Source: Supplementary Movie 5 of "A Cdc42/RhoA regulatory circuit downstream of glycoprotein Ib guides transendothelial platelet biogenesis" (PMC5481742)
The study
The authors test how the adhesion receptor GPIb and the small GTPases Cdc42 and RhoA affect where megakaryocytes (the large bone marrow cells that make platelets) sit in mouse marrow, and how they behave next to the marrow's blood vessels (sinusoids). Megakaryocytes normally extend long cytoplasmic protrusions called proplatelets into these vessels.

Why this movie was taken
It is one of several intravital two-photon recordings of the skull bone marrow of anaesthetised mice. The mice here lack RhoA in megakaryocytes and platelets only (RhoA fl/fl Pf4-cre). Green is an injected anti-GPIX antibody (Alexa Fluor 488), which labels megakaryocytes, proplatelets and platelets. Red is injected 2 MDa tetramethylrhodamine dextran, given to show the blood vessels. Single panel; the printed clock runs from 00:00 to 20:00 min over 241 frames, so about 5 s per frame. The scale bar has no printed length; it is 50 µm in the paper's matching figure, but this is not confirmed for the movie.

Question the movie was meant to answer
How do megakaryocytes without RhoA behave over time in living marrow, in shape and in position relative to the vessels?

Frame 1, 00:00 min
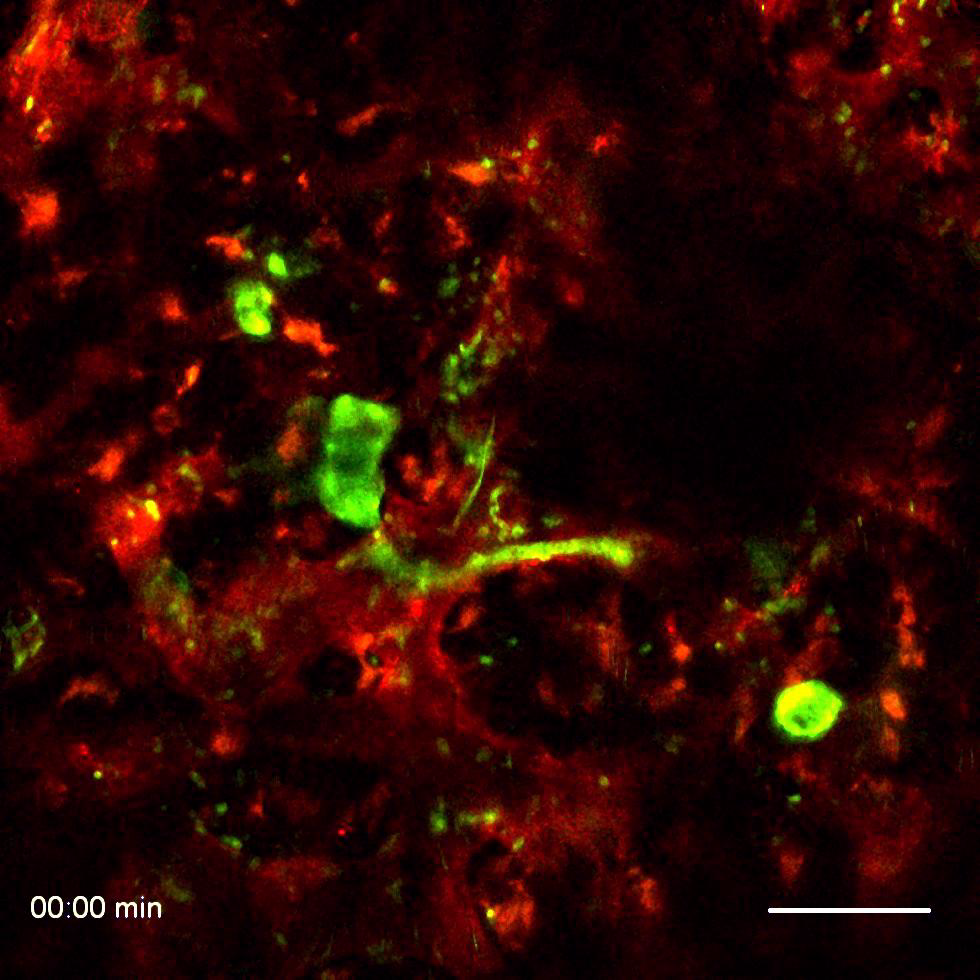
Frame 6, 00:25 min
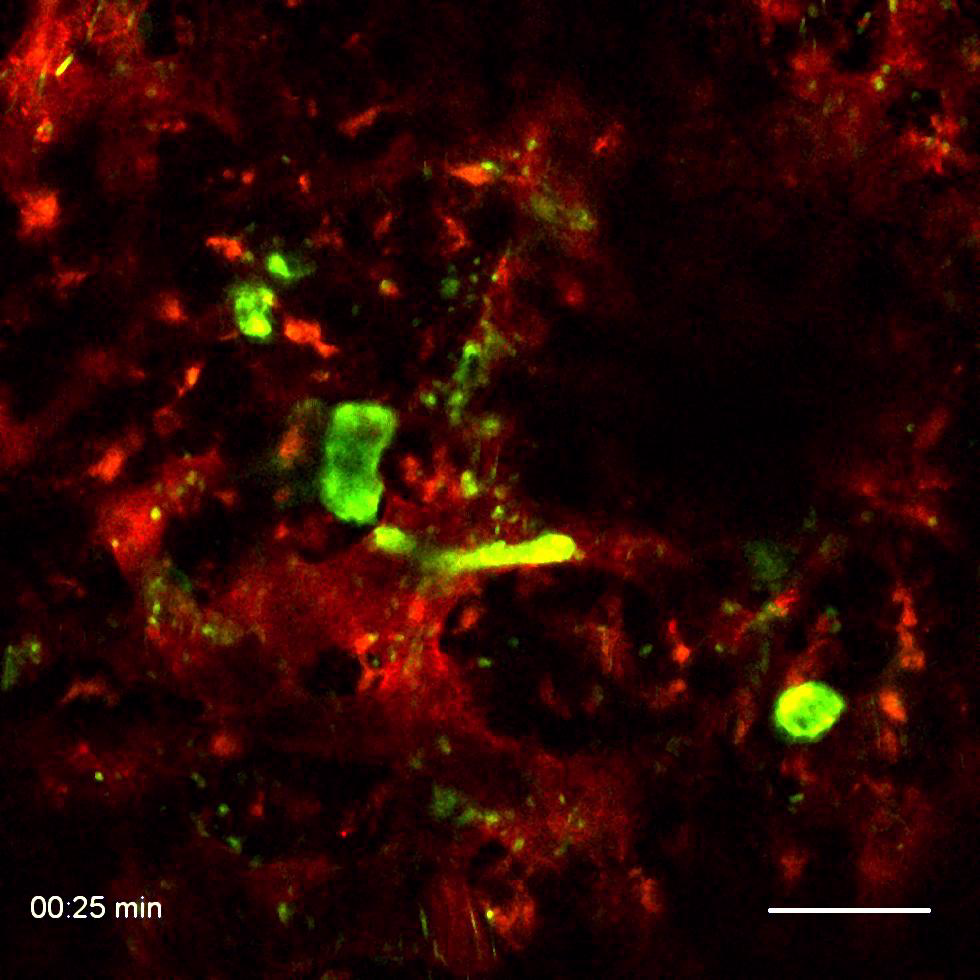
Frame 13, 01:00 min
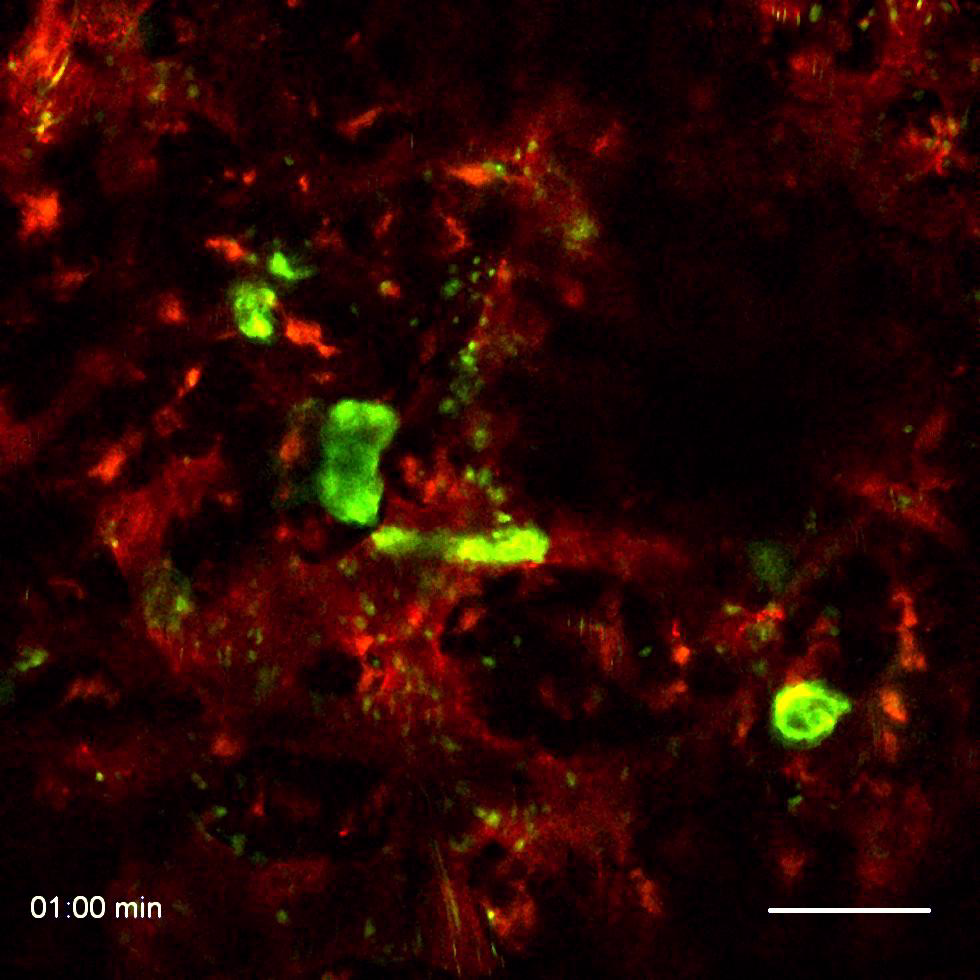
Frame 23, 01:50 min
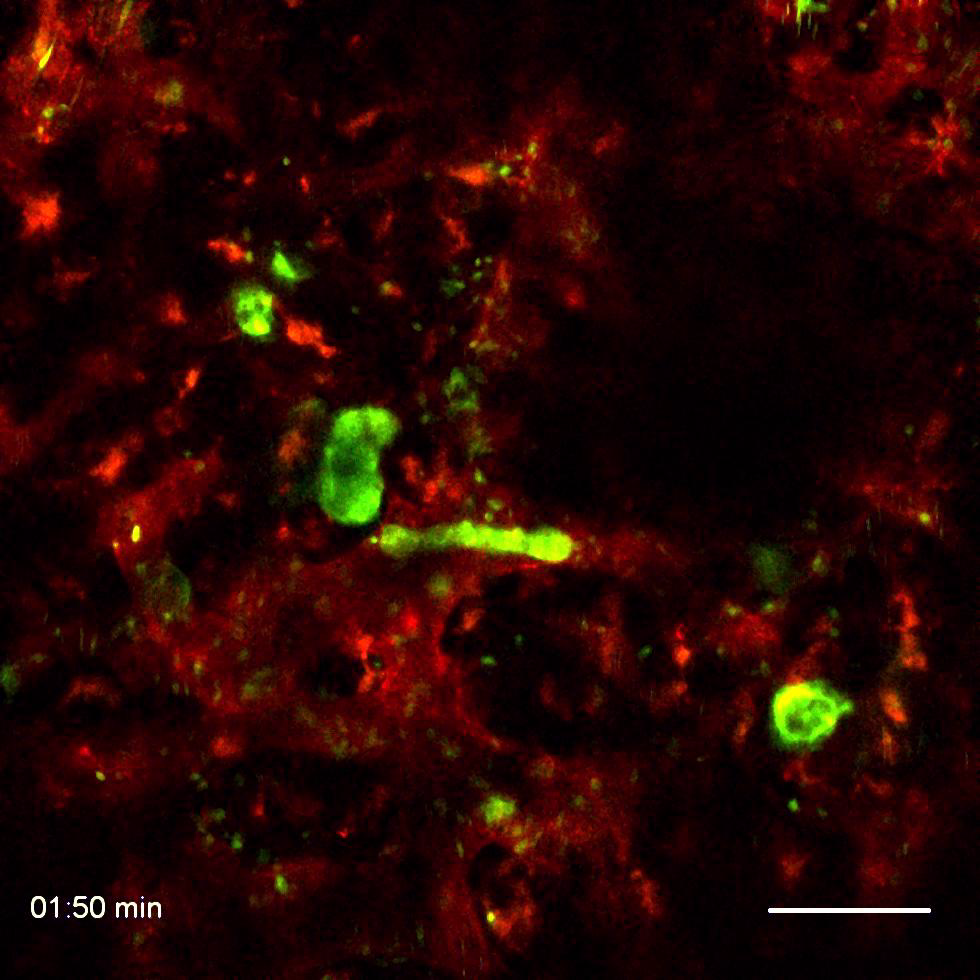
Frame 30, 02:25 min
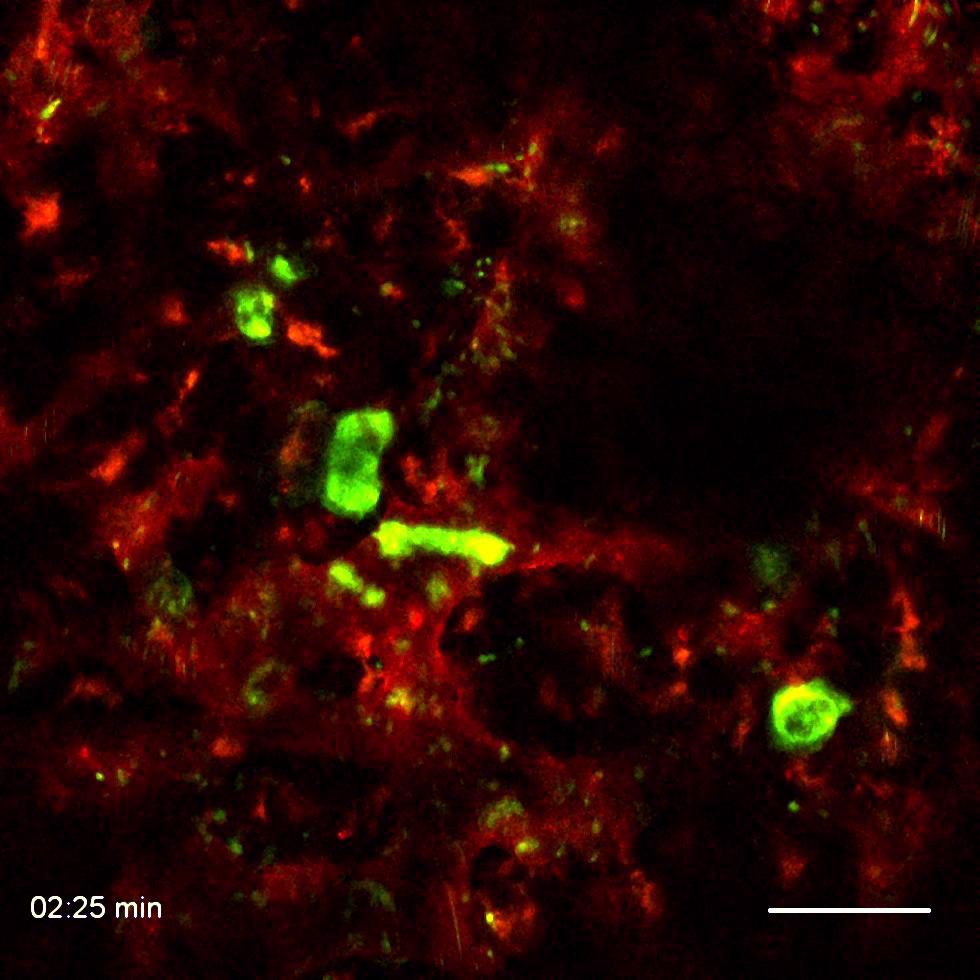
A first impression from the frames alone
A long intravascular process recoils, rounds into one ball and leaves whole. Seen: a shaft about 80 µm long (if the bar is 50 µm) becomes a club by 03:30 and a compact ball by 06:45. It later moves down the branch as one piece, is last seen faintly at 17:15 and is gone by 17:20. The parent body stays outside the vessel. Known: thick protrusions and large detached pieces occur in normal mouse marrow (PMC6211653), so a large fragment alone is not new. Less expected is the order: extended first, then fully rounded over minutes before release, instead of being drawn into a thread and pulled off. Inference: release here may go through a relaxed ball. One RhoA-deficient cell cannot link this to the genotype.

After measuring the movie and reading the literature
Platelet-making arm shortens, rounds up, then breaks free
In one event in one mouse lacking RhoA in its platelet-making cells, a long arm inside a marrow vessel shrank in steps to a ball, lost its narrowing link to the parent cell, stayed near the same spot for about two to three more minutes and then left as one piece.

This is one event in one cell. It could not be tested in depth, for flow speed, for membrane continuity at the neck, or against counts in control mice. In the two other movies with a comparable process, one wild type and one lacking RhoA, the process stretched into a thread instead.

Megakaryocytes make platelets by pushing arms of cytoplasm through the wall of marrow vessels. In this recording from a mouse lacking RhoA in that lineage, an arm about 80 µm long lies along a vessel branch. The first reader saw it shorten, become a ball and leave whole. The order of events is confirmed.

Tip-to-root distance fell from 79 µm to 53 µm in 45 s, rose to 63 µm by 02:00, then fell to 34 µm by 03:30. Aspect ratio went from 7 to about 1.3-1.4 by 05:30-06:50. The shaft thickened as it shortened. A field-wide jump, probably refocusing, falls between frames 43 and 44 and a smaller one between 168 and 169. Most shortening precedes the first, so focus does not explain it. Area and green signal drop at that jump, and the parent's area grows over frames 31-67, so it is not shown that all of the shaft ended up in the ball.

The first account needs one correction. A bridge to the parent thinned to a thread at about 09:45-10:45 and was not seen by 11:05, although a cruder intensity measure reaches a low level only by 12:20. The ball stayed near the same spot until about 14:10, drifted, and left at about 5.5 µm/s at 17:00-17:05. Neck loss and departure are thus separate in time. Why the arm recoiled, and what held the ball, are untested; a change in flow remains possible.

The paper says such cells 'extended and eventually released very large proplatelet-like fragments', citing this movie. Its still shows only the extended shaft, which might suggest that the long arm itself broke away; what left was a body about 16-20 µm across. Recoil and rounding were not found in the passages read. The nearest paper opened, PMC6211653, already reports large protrusions that extend and retract in marrow without RhoA deletion, and one cut on the marrow side. What is left as new is the ordered sequence followed in one cell. It says nothing about RhoA until rounding before release is counted blind in mutants and controls with z-stacks.

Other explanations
1. Focus or tissue motion took the shaft out of plane. Against: 45 µm of shortening inside frames 1-43, with thickening, brightening and stable neighbours. For: sizes step at 43/44 and green falls there. About 10% as the main cause.
2. A local change in flow let the shaft fall back, rather than the cell retracting it. For: sudden departure along the same branch (5.5 µm/s). Platelet-spot counts were inconclusive (sinus 22.9, 18.7, 20.6, 15.1 per frame in successive windows; upper branch fell 21.9 to 10.6 across the movie), and the fall in the upper branch leaves a flow change open. About 35%, compatible with the best explanation.
3. The shaft was already cut off at frame 1 and later touched the parent. For: the dark gap. Against: its left end stays pinned beside the parent and a broad bridge follows. About 15%.
4. A platelet aggregate. Against: smooth, evenly bright shaft; nearby clusters look granular and change fast. About 3%.

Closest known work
PMC6211653 (opened), nearest: intravital imaging with electron microscopy in mouse marrow without RhoA deletion. Same: large protrusions 'protrude and retract' in the sinusoid over 20 min, out of step with each other; a protrusion was found detached, with scission on the marrow side, and flow alone was thought not to be solely responsible. Left as new: one protrusion followed from long shaft to ball, neck loss, then delayed departure; seen once.
PMC5481742 (source, opened): reports release of large fragments, not the order.
PMC3720647 (found, not opened): RhoA deletion in megakaryocytes and platelet output.
PMC7614665 (found, not opened): maturation of released preplatelets, a different stage.
Rounding of preplatelets in culture is recalled knowledge, not tested here.

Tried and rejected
First segmentation used the wrong window and missed the process; redone in checks. Volume of revolution was too unstable to test conservation (platelet merging at frames 38-43, focus jump, blur). Platelet-spot counts as a flow measure were inconclusive. A genotype contrast was dropped: one wild type event is not a rate, and that bulb (Movie 1; bar of 59 px taken as 50 µm) itself shortens slightly, from about 18 to 15 µm over frames 1-9, before stretching to about 53 µm at frame 57 and leaving a thread. Brief shortening is therefore not peculiar to the mutant.

